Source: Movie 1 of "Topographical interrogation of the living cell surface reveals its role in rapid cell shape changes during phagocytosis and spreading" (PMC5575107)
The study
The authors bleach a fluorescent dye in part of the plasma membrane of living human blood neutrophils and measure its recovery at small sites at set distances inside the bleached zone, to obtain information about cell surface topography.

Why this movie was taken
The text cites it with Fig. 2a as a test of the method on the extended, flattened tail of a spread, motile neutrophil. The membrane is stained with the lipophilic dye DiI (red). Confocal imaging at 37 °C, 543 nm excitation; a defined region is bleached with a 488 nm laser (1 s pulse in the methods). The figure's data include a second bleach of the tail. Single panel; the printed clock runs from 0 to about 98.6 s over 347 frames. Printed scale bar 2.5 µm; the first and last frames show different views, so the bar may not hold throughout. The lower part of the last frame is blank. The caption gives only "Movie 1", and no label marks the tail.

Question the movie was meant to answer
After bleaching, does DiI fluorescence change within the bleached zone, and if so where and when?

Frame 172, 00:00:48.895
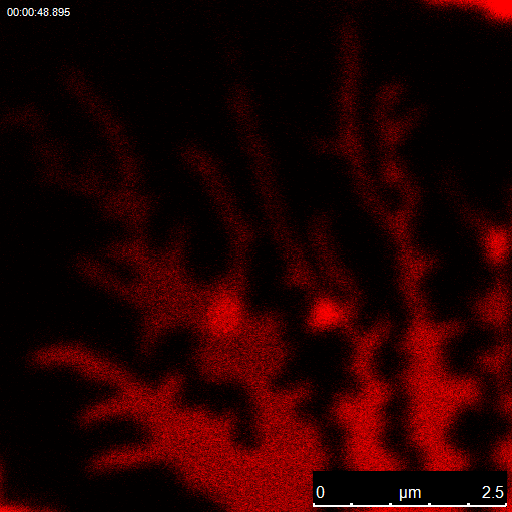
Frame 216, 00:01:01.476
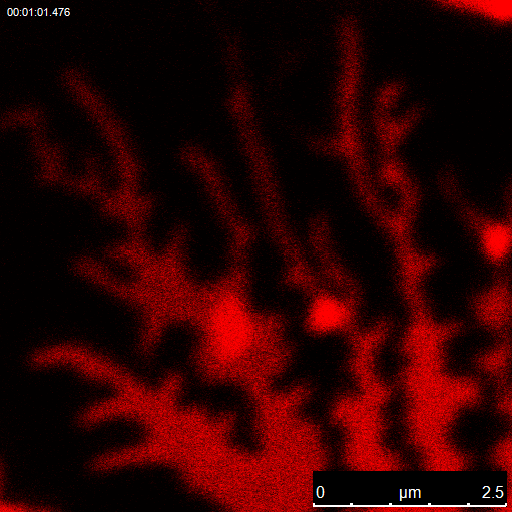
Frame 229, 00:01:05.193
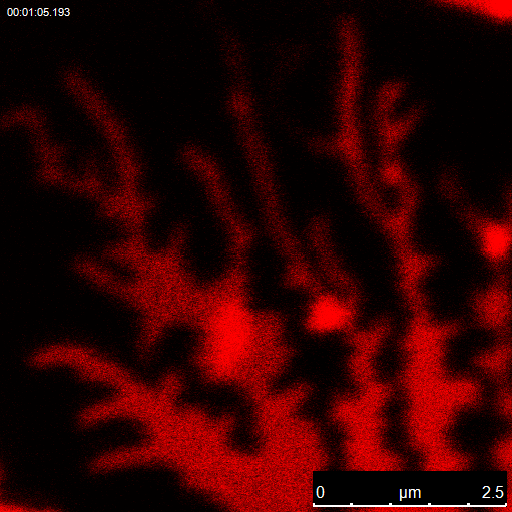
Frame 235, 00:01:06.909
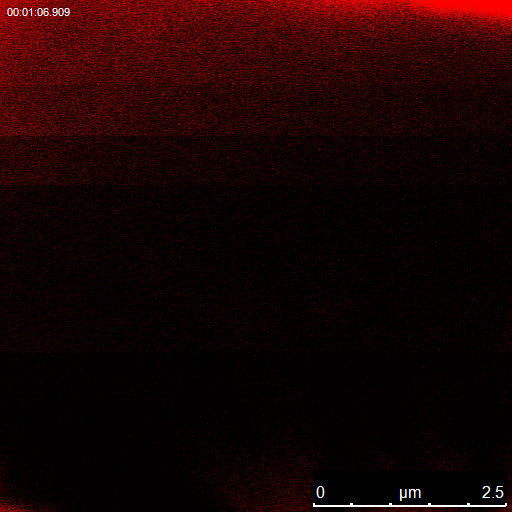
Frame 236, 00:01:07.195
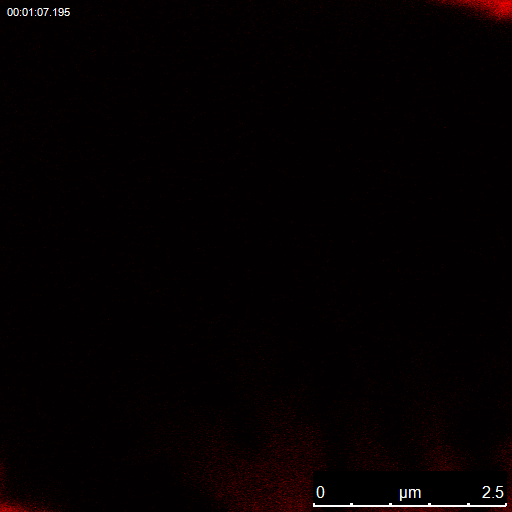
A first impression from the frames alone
Small sites rise above their own pre-bleach DiI while the rest of the tail stays below it, in both recoveries. Seen: the spots stand out within roughly 4 to 10 s of the first bleach, are erased by the second, then refill and again outshine membrane nearer the source. According to the notes, the smaller ones exceed their pre-bleach signal. Established: refilling of fixed membrane from a partly depleted source should not overshoot. Inference: they gained membrane as swellings, blebs or folds. Alternatives are migrasome-like growth on a retracting tail, or light-induced lipid oxidation that changes membrane shape or makes DiI accumulate there without added area. Refilling after the second bleach argues against sealed vesicles.

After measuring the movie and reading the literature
Bleached neutrophil tail gathers dye into bright blobs
In one neutrophil tail, two small spots came back brighter than before the laser bleach in both recoveries, while nearby flaps and bridges faded across the first bleach but not the second, so a light-triggered rearrangement is likely but untested.

What is missing comes first. There is one cell, no unbleached tail, no second label and no z-stack, so the cause cannot be tested. The best internal test of a light effect came out mixed: structure was lost in a step at one of two bleaches.

A spread neutrophil leaves a flat, branched tail. The authors bleach its DiI twice and watch dye return. With fixed membrane, no place should come back brighter than before.

Two places do, in both recoveries. The junction under two thin strands (A) and a knot on the outer strand (C) rise from 210 and 183 to about 248 grey levels, already clipped, while surrounding sheets and strands reach about 60-80% of their old value. They are the only patches of any size above 1.05x pre-bleach. The picture does not drift. So the first reader's observation stands for two of three spots. The third patch, in the sheet, only regains its near-ceiling value and drifts.

What the first reader missed is loss. Within about 12 s across the first bleach, seven patches fall below 0.6 of expected, among them a flap steady at 205-207 before. Four recovery intervals without a bleach give zero or one, as does the pre-bleach interval. The second bleach gives none, or two in a different comparison. Two edges and a corner strand were already fading before any bleach.

Gains look about equal to losses after the first bleach, but much of the loss is the distant flap, which may simply have been cut off; after the second bleach gains are twice the losses. Local redistribution is therefore possible, not shown.

A's first recovery is nearly predicted by its second, so A was largely formed early; C fails that test and was still changing. Both refill after the second bleach, so they are open to the tail.

Best reading, at about one half: the first bleach set off retraction and rounding-up of fragile tail parts. Spontaneous retraction or migrasome-like bulging is the main rival; bulging at junctions is known under osmotic or tension shock (PMC11900186). Dye trapping, local focus and net membrane delivery remain open.

The paper calls the tail uniform and plots three sites that stay below pre-bleach; Fig. 2a appears to show another tail. Its text does not mention the spots; the supplement's pictures could not be opened. Movie 2 is looped and cannot serve as a control.

This is a small, single-cell caution for FRAP-based topography.

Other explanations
1) Spontaneous tail retraction or migrasome-like bulging at branch points that coincided with bleach 1: about 0.22. For: step at only 1 of 2 bleaches, pre-bleach fading, B's steady drift, A at a branch base (junctions are preferred). Against: 7 deficits within about 12 s versus 0-1 in other intervals.
2) Dye accumulating or brightening in oxidised membrane without extra area: about 0.13. For: one dye only; gains are not matched by nearby losses once the flap is left out. Against: flap and bridge losses need something more, such as being cut off from dye supply.
3) Local movement into the focal section: about 0.08; overlaps with blebbing. No z-data. Whole-field defocus is unlikely (no drift, sharp outlines elsewhere).
4) Net membrane delivery by flow or vesicle fusion: about 0.06. Raised from the earlier version because gain exceeds local loss. 
5) Clipping or display artefact: under 0.01; clipping reduces the overshoot.
Sealed vesicles: excluded for A and C, which refill after bleach 2.

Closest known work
Nearest opened: PMC11900186 (passages). Same: local bulges on branched tail fibres within tens of seconds, over 80% at junctions. Different: hypotonic or tension trigger, other cells, no bleach. Left as new: a bulge-like spot at a branch base plus another on a strand, in a neutrophil tail after a DiI bleach, with overshoot in two recoveries of one cell.
PMC9950420 (opened, passages): tension jump makes DiI-C12-bright swellings on pulled tubes; no bleaching.
PMC6281678 (opened, passages): near-infrared laser raises FM 4-64 membrane signal by 19% and enlarges FRAP recovery; reversible dye uptake from the bath, no shape change reported in the passages read.
PMC6096984 (opened, one passage): light-driven area increase and budding in synthetic vesicles with a photoswitch.
PMC8323123 (not opened, abstract only): photosensitiser lipid peroxidation in synthetic vesicles.
PMC5575107 (opened): source; not described.
Blebbing and retraction under strong light on membrane dyes is established knowledge; the searches surfaced no DiI-FRAP neutrophil example.

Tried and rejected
Drift (none). Saturation as cause (works the other way). Patch B as an overshoot site (ceiling-limited, drifting). My earlier claim that gains and losses cancel (narrowed: depends on a distant flap, fails across bleach 2). My earlier claim that the second bleach moved B (dropped: B also shifts without a bleach). Outline overlap as proof of a bleach effect (0.715 and 0.68 across bleaches, but also 0.746 within recovery 2, a check, so dye gradient confounds it). Movie 2 as a control (looped). Local source for C untested at the frame edge. Micrometre sizes not used, as the printed bar ignores zoom.

